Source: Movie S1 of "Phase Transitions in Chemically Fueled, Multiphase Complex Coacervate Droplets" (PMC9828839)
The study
The authors build a cell-free model of membraneless organelles from a short peptide and two polyanions, poly-U RNA (pU) and polystyrene sulfonate (pSS). A carbodiimide fuel temporarily activates the peptide, raising its affinity for the polyanions; the activated peptide hydrolyses back spontaneously. They ask how this reaction cycle affects the droplets.

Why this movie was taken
It follows droplets in bulk solution after one addition of fuel, probably the lower dose (15 mM), with 15 mM peptide, 5 mM pU and 5 mM pSS in MES buffer, pH 5.3. Confocal microscopy; red is Cy5-pSS, green is Cy3-A15 bound to pU; the peptide is not labelled. There are no cells. Single panel; printed clock from 5.21 to 17.81 min, presumably time after fuel addition; 85 frames, about 9 s apart if evenly spaced. Scale bar 3 µm.

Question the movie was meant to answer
How do the number, size and internal organisation of the droplets, and the location of the two polyanions, behave over time at this fuel dose?

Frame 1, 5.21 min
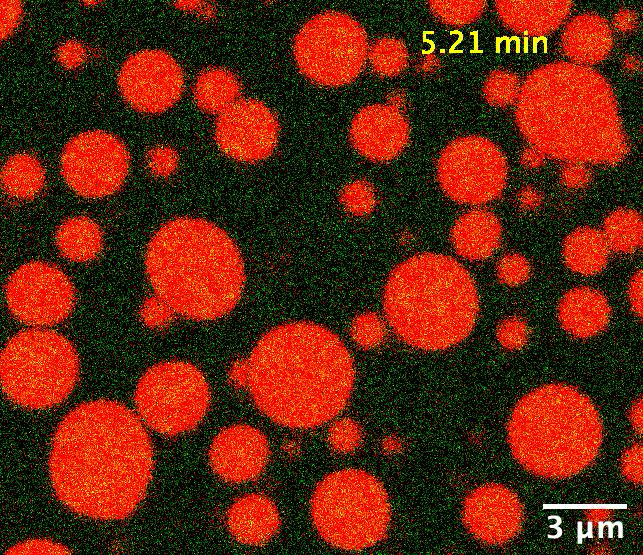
This is a cell-free model of a membraneless organelle: a short peptide condenses two competing polyanions, pU RNA and pSS, into liquid droplets by complex coacervation. In related chemistry, the carbodiimide converts the peptide's acidic aspartate to an anhydride. This removes negative charge, so the peptide binds polyanions more tightly until water hydrolyses it back [PMC7560875]. The droplets' composition should therefore follow the balance between activation and hydrolysis. pSS probably binds the peptide more strongly than pU does: related peptides bind pSS with dissociation constants of tens of micromolar, against millimolar for pU [PMC13485242]. The experiment can thus ask whether the two polyanions mix, separate within a droplet or leave it as the fuel runs down.

At 5.21 min the droplets are abundant, about 1 to 4 µm across and strongly enriched in Cy5-pSS, with little pSS left in the surrounding solution. pSS fills each droplet evenly, with no core, shell or vacuole, although the Cy5 display is near its ceiling and could hide concentration differences. Cy3-A15 is weak but also fills the droplets, at about 1.6 times its level outside and without a rim or core, so some pU is probably mixed into the pSS phase; a little Cy5 bleed-through could add to this. The droplets behave as liquids: most are round, while a large one with a shoulder is probably relaxing after fusion. Other touching pairs may merge or simply overlap in depth. Activated peptide is presumably still plentiful, but it is unlabelled.

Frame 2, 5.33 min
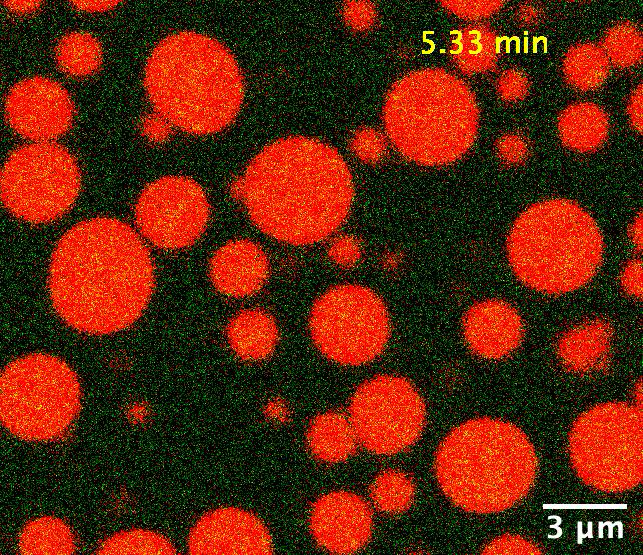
The droplets have not measurably changed in number, size or composition over about 7 s. Nearly the whole population has shifted together by 6 to 7 µm while neighbours kept their spacing, so the field of view moved, or less likely the sample drifted. The new droplets were carried into view rather than nucleated, and the missing ones did not dissolve. The shouldered droplet left the field, so its suspected relaxation cannot be checked.

Several touching pairs that can be followed remain separate, perhaps because they lie at different depths or because the film of solution between them has not yet drained; 7 s is too short to judge how fast droplets merge. One large, angular, elongated droplet has become a smoother, slightly rounder oval, consistent with surface tension reshaping a viscous liquid. Cy5-pSS still fills the droplets evenly, without vacuoles, and the weak, even Cy3-A15 signal inside them has not moved. Any loss of activated peptide is not yet enough to alter the droplets visibly.

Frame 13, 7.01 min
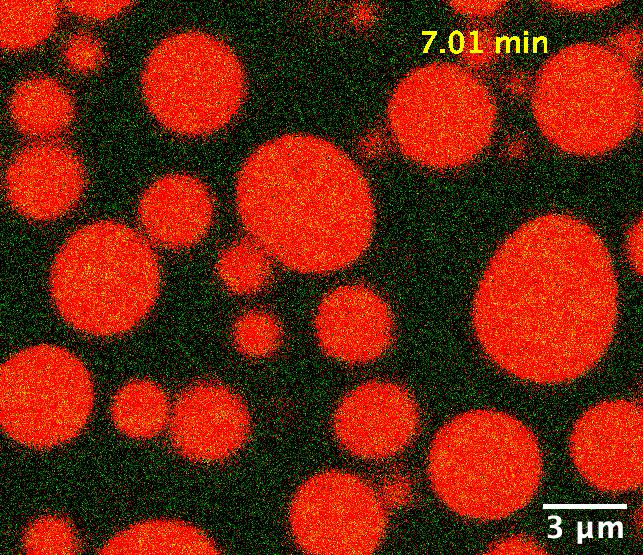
The droplets are coarsening by coalescence: fewer, larger droplets now hold the pSS. One touching pair becomes a single oval within about 7 s, by 5.45 min, then rounds over the next half minute or so. Three small neighbours and a blurred newcomer give way to one droplet about 4 µm wide by 5.93 min. Between 6.65 and 7.01 min, two large droplets and a smaller neighbour became one egg-shaped droplet about 5 by 6 µm, still rounding under surface tension. Merging can therefore finish within seconds, and contact or film drainage is probably the slow step, since some touching pairs remain separate.

Some products, notably the enlarged, still oval central droplet, exceed what their visible partners could supply, and other droplets appear at full size. Droplets from other depths, probably sinking, must be joining; nucleation would start small. The smallest droplets look blurred, so a slight focus change could mimic dissolution.

Cy5-pSS remains even, without vacuoles. The even Cy3-A15 signal inside the droplets slips from about 1.6 to 1.45 times that outside, so pU may be thinning out in the growing pSS phase, though bleaching could contribute. A small bright Cy3-A15 spot sits on the rim of the upper of the two large droplets at 6.77 min, just before they merge. Coarsening lowers interfacial area and needs no fuel, so it does not report activated peptide levels.

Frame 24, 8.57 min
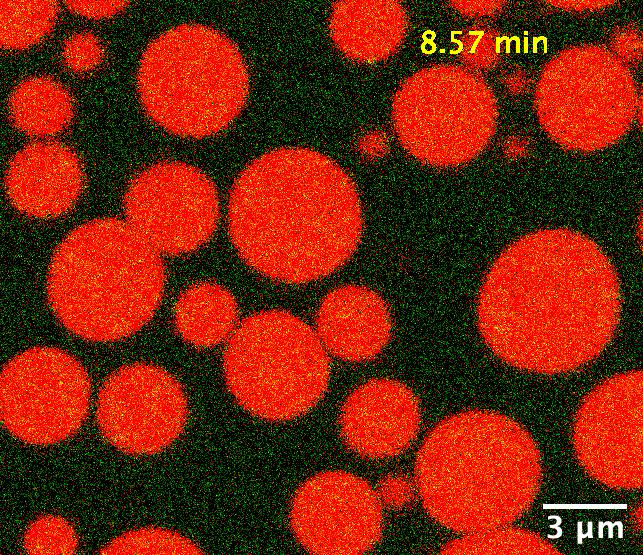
The droplets keep coarsening by coalescence, and the pSS-rich phase still flows as a liquid. The egg-shaped droplet and the central oval, which absorbed its small neighbour, were nearly round by 7.25 min. A freshly fused oval below them rounded up between 7.85 and 8.33 min, with most of the relaxation done within about 10 s. Meanwhile, touching pairs elsewhere stay separate, so reaching true contact still limits coarsening more than flow does.

Material keeps arriving from other depths: full-size droplets appear, and the droplet beside the central one grows from about 2.6 to 3.3 µm after 8.33 min without a visible partner. The smallest droplets blurred around 7.6–7.9 min and sharpened again, which supports a focus change over dissolution.

Several large droplets narrow by roughly 3–6% after 7.25 min. Early deactivation releasing peptide could contribute, but focus and sectioning might explain it. Cy5-pSS remains even, without vacuoles. Diffuse Cy3-A15 inside the droplets drifts down a little further, to about 1.4 times the level outside, so pU is still only weakly held and shows no core or shell. Loss of activated peptide is not yet evident.

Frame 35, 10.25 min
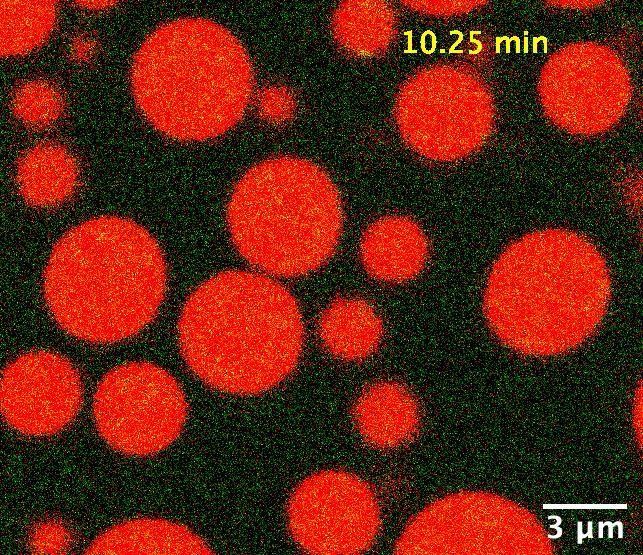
The droplets are now losing volume while they still coalesce, probably because peptide deactivation has begun to outpace activation. The isolated large droplet narrows from about 5.1 to 4.6 µm, and the central one from about 4.9 to 4.3 µm. If they remain spherical, that is roughly a quarter to a third of their volume. Ostwald ripening would make the larger droplets grow, and a focus change could exaggerate shrinkage in the small, blurred ones but hardly explains this steady loss in large ones. The slight narrowing I noted earlier was therefore probably the start of dissolution.

Fusion briefly reverses the loss. A touching pair became one droplet about 5 µm wide by 8.93 min, close to its summed volume, then shrank to about 4.5 µm. Another fusion product exceeds its visible partners, and the large upper-left droplet jumps from about 4.1 to 4.5 µm by 10.01 min with no partner in focus, so material still arrives from other depths.

Cy5-pSS stays even, without vacuoles, implying that material leaves without visible internal demixing. Diffuse Cy3-A15 inside the droplets is at its weakest, about 1.35 times the level outside, so little pU is mixed in. A faint Cy3-A15 spot stays on the rim of a small droplet at the top edge through most of this interval; it may be a pU-rich speck or a probe aggregate.

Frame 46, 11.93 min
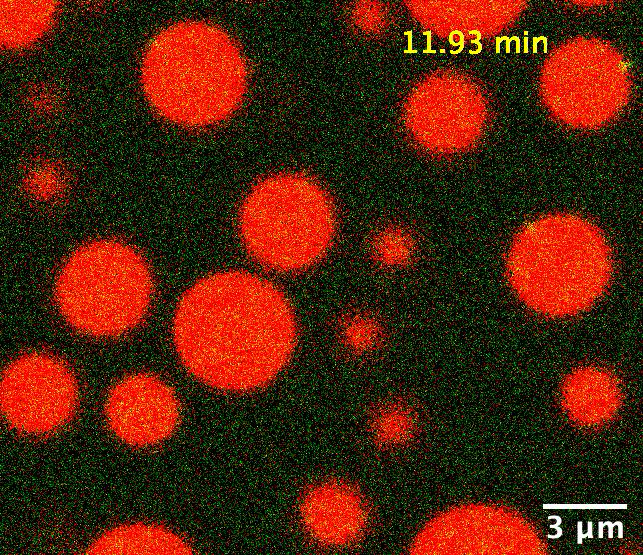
The droplets are now dissolving faster than fusion can rebuild them, which fits hydrolysis of the activated peptide weakening its bonds to the polyanions. Large droplets without a fusion partner narrow steadily: the isolated one from about 4.6 to 3.8 µm, the central one from about 4.3 to 3.6 µm. If spherical, each loses about 40% of its volume in 1.7 min. The faint Cy5 between droplets rises slightly, as expected if pSS is returning to solution. Several of the smallest droplets fade almost completely, though shrinking may also drop their midplanes below the focal plane.

Three droplets briefly reverse the loss. The one at upper right swells from about 3.4 to 4.1 µm by 10.61 min and the upper-left one from about 4.0 to 4.3 µm by 11.33 min, both without a partner in focus. The one below centre grows from about 3.8 to 4.5 µm by 11.93 min, just after a blurred droplet passes its lower edge at 11.81 min, so droplets from other depths are still fusing.

A brighter Cy3-A15 spot than before marks the isolated droplet's edge, faint at 10.85 min, brightest at 11.33 min, then fading. Another sits on the upper-right droplet's rim from 11.57 min. These may be pU-rich domains separating from the pSS phase, or stray probe aggregates. pSS stays evenly distributed, and diffuse Cy3-A15 inside the droplets stops falling.

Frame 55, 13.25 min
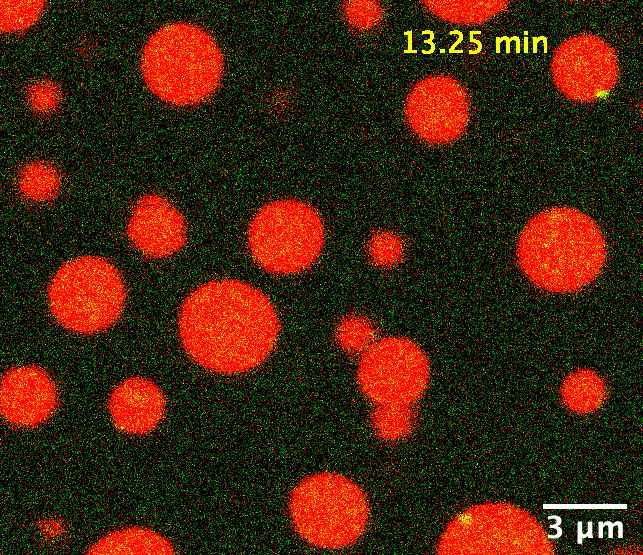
Dissolution is quickening, which fits the fuel being nearly spent and hydrolysis now dominating. The central droplet narrows from about 3.6 to 2.8 µm, losing about half its volume in 1.3 min if spherical. The isolated one goes from about 3.8 to 3.1 µm and loses nearly as much, although fusion topped it up on the way.

Sinking droplets still feed fusion. Several full-size ones enter the focal plane and some leave within seconds, too fast for nucleation or dissolution. The lowest small droplet swells from about 2.4 to 3.4 µm by 12.41 min, after a blurred droplet appears beside it. A newcomer lies next to the isolated droplet at 12.77 min and is gone at 13.01 min, when that droplet has regained about the matching volume. Another probably merges with the large droplet at the lower edge, which becomes egg-shaped at 13.01 min and rounds up by 13.25 min. Yet another now touches two small droplets.

The smallest droplets I described as fading have sharpened again, so depth explained much of that.

Diffuse Cy3-A15 inside the droplets now climbs, from about 1.4 to 1.7 times the level outside, while pSS stays largely even and free of vacuoles. pU therefore seems to become more concentrated as the phase contracts, leaving more slowly than the rest. Submicron Cy3-A15 spots also appear on several droplets, mostly at rims, and come and go; they may be pU-rich domains or probe aggregates.

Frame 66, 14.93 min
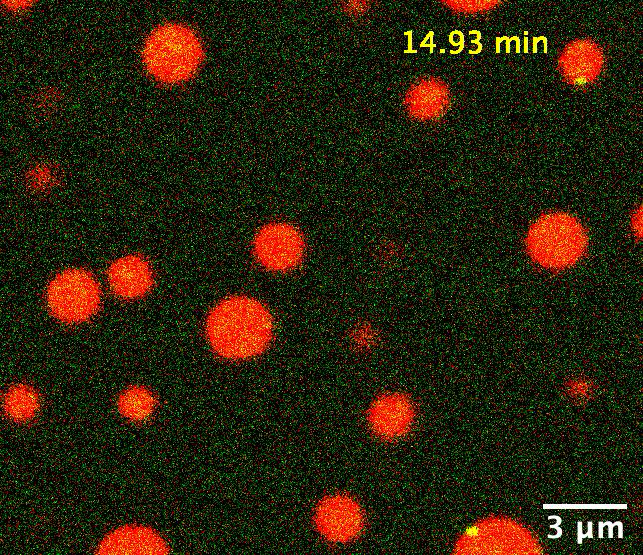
Dissolution now dominates, and it takes a similar share of volume from droplets of different sizes. In-focus droplets that start about 2 to 3.5 µm wide mostly end near 70% of their former diameter, a loss of roughly two-thirds of their volume if spherical. That proportionality suggests the whole pSS phase is shrinking as activated peptide hydrolyses, rather than small droplets feeding large ones or material being lost at a fixed rate from the surface. Related droplets with a single polyanion also shrink at a rate constant independent of their size and equal to that of hydrolysis [PMC9400878]. The smallest are now barely detectable, although sinking midplanes may exaggerate this.

Fusion still occurs but no longer offsets the loss. By 13.37 min the newcomer has merged with its lower partner, while the upper one stays separate and fades. Another full-size droplet touches a neighbour by 14.33 min, yet both shrink and a gap opens by 14.93 min.

Diffuse Cy3-A15 keeps rising inside the shrinking droplets, to about 2.2 times the level outside, so pU is being concentrated rather than driven out ahead of pSS, although each droplet's total still falls. Two Cy3-A15 spots persist on their droplets' rims, one moving along the rim. Stable pU-rich domains or attached probe aggregates both fit. Cy5-pSS shows no vacuoles.

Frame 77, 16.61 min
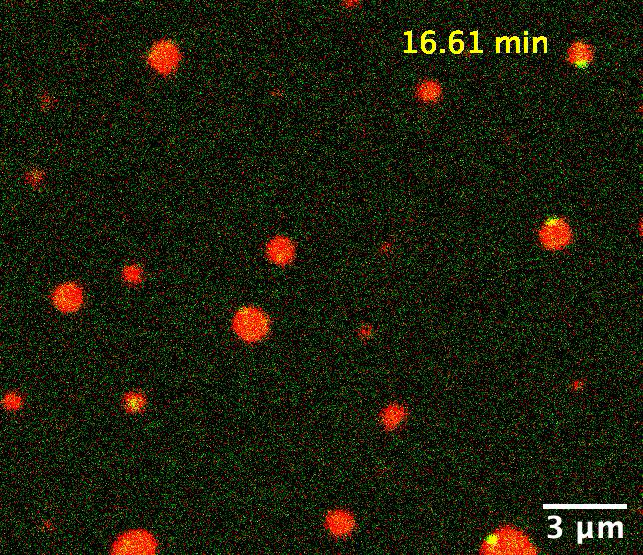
Dissolution now runs unopposed and takes a larger share in the same time, consistent with hydrolysis leaving too little activated peptide to hold the pSS phase together. Well-focused droplets shrink to about 54–60% of their diameter, the largest fully in view, below centre, from about 2.4 to 1.35 µm. If spherical, most lose roughly 80–85% of their volume in 1.7 min. The loss is steepest up to about 15.8 min and eases after 16 min, when the edges are sharp. Sinking midplanes may have exaggerated the steep part, but the easing is probably real. I see no fusion: the close pair on the left simply pulls apart as both shrink. The remaining pSS stays bright and even, without vacuoles, so the droplets shrink as a dense phase rather than visibly thinning.

Cy3-A15 spots outlast the phase around them. The upper-right droplet's spot now occupies much of its lower rim, another appears on the right-hand droplet by 16.01 min, and a small lower-left droplet carries one near its middle. Diffuse Cy3-A15 elsewhere in the droplets stays above twice the level outside, so pU is not being expelled wholesale. The spots could be long pU chains that dissolve slowly, as proposed for long-lived specks in related peptide–pU droplets [PMC13485242], though probe aggregates remain possible.

The smallest droplets sharpened again around 16.01 min, so their earlier fading was partly defocus.

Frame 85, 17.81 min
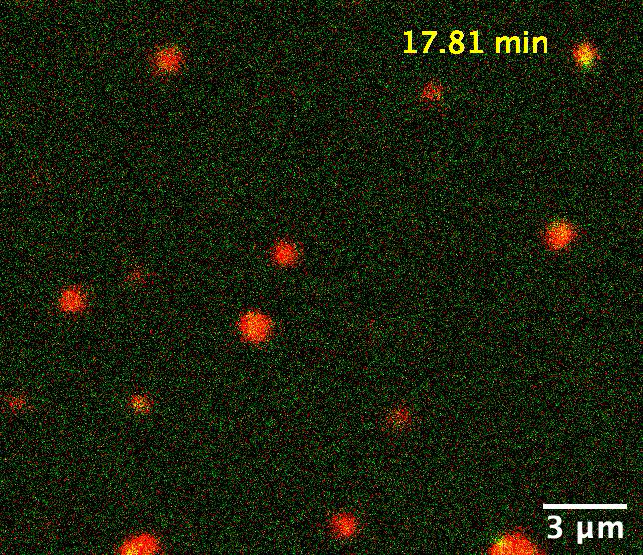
The pSS phase is still dissolving as activated peptide runs out, but more gradually. The number of detectable droplets falls from about two dozen to 14, with a few edge droplets lost to drift rather than dissolution. The smallest fade nearly completely, while the droplet below centre narrows only from about 1.35 to 1.2 µm. Most of the larger droplets already shrink slowly by 17.2 min, while their edges are still sharp, so the slowdown is not just blur. It could mean that the reaction is approaching its end, or that the remnants resist dissolution; their small size also makes diameters harder to measure. After about 17.2 min edges soften and Cy5-pSS dims together, so shrinking midplanes or a focus change probably contribute to this first clear drop in pSS brightness, and it need not mean a thinner phase. No fusion or vacuoles appear.

Cy3-A15 spots on the right-hand and lower-right droplets become diffuse after 17.3 min, whereas in the shrinking upper-right droplet the signal now overlaps most of the pSS. Remixing of pU is possible, but defocus would look similar, and probe aggregates remain possible. Residual droplets persist at the end, so complete dissolution is not shown.

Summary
The peptide condenses polyanions into liquid coacervate droplets. Carbodiimide activation presumably strengthens its binding, and hydrolysis weakens it. At 5.21 min, abundant round droplets 1–4 µm wide hold most of the visible Cy5-pSS and a little Cy3-A15 (pU). Until about 8.5 min they mainly coarsen: they fuse and round up within seconds, fed by droplets from other depths, and reach 5–6 µm at 7.01 min. From about 8.5 min, large droplets lose volume; by 10.25–11.93 min the loss outpaces fusion, consistent with deactivation overtaking activation. By 14.93 min dissolution dominates. It eases after about 16 min, and at 17.81 min 14 droplets, mostly near 1 µm, remain. pSS stays even, without vacuoles. Diffuse Cy3-A15 inside the droplets dips from about 1.6 to 1.35 times the outside level by 9.4 min, then climbs above twice that level as they shrink. Bright Cy3-A15 spots appear from 6.77 min, and some outlast much of the pSS phase around them.

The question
This movie answers it partly. Number and size are clear: fusion makes fewer, larger droplets (5.21 to 7.01 min), then nearly all shrink (11.93 to 17.81 min). The number falls through fusion, field movement and late fading. Complete dissolution is not shown, and nucleation precedes the movie. pSS is located clearly: it fills the droplets evenly until late defocus, although the near-ceiling Cy5 display hides concentration changes. pU is located less securely: weak Cy3-A15 is mixed evenly through the pSS phase, becomes more concentrated as that phase contracts, and also collects in a few rim spots. No core, shell or vacuole forms. Other movies of this study show Cy3-rich shells and vacuoles, so the imaging can reveal them, but the conditions of those movies are not stated here. Bleed-through and probe behaviour are not controlled, fuel and activated peptide were not measured, and there is no dose comparison.

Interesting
1. Droplets shrink in proportion to their size. Eight starting 2.7–4.5 µm wide keep 50–57% of their diameter from 11.93 to 14.93 min, whatever their size. Phase volume may follow the falling pool of activated peptide, rather than surface-limited loss. Related single-polyanion droplets behave this way, with a rate constant matching hydrolysis [PMC9400878]. Here the rate is not constant: it peaks near 15.5 min and eases after 16 min. Fairly sure of the proportionality, less of the rates, which focus affects. Test with z-stacks and timed HPLC of activated peptide.

2. Cy3-A15 concentrates while the pSS phase dissolves. pU may leave more slowly than the other components, and the persistent spots may be long pU chains, as proposed for specks in related droplets [PMC13485242]. The rise and the spots are certain; their identity is not. Test with directly labelled pU, a scrambled probe, pU-free droplets and FRAP.

3. Touching droplets often stay separate, although fusion products relax within seconds. Film drainage or interfacial charge may delay merging, or the pairs may lie at different depths. Low to moderate confidence. Test by bringing droplets together with optical tweezers while varying salt and fuel, alongside zeta-potential measurements.

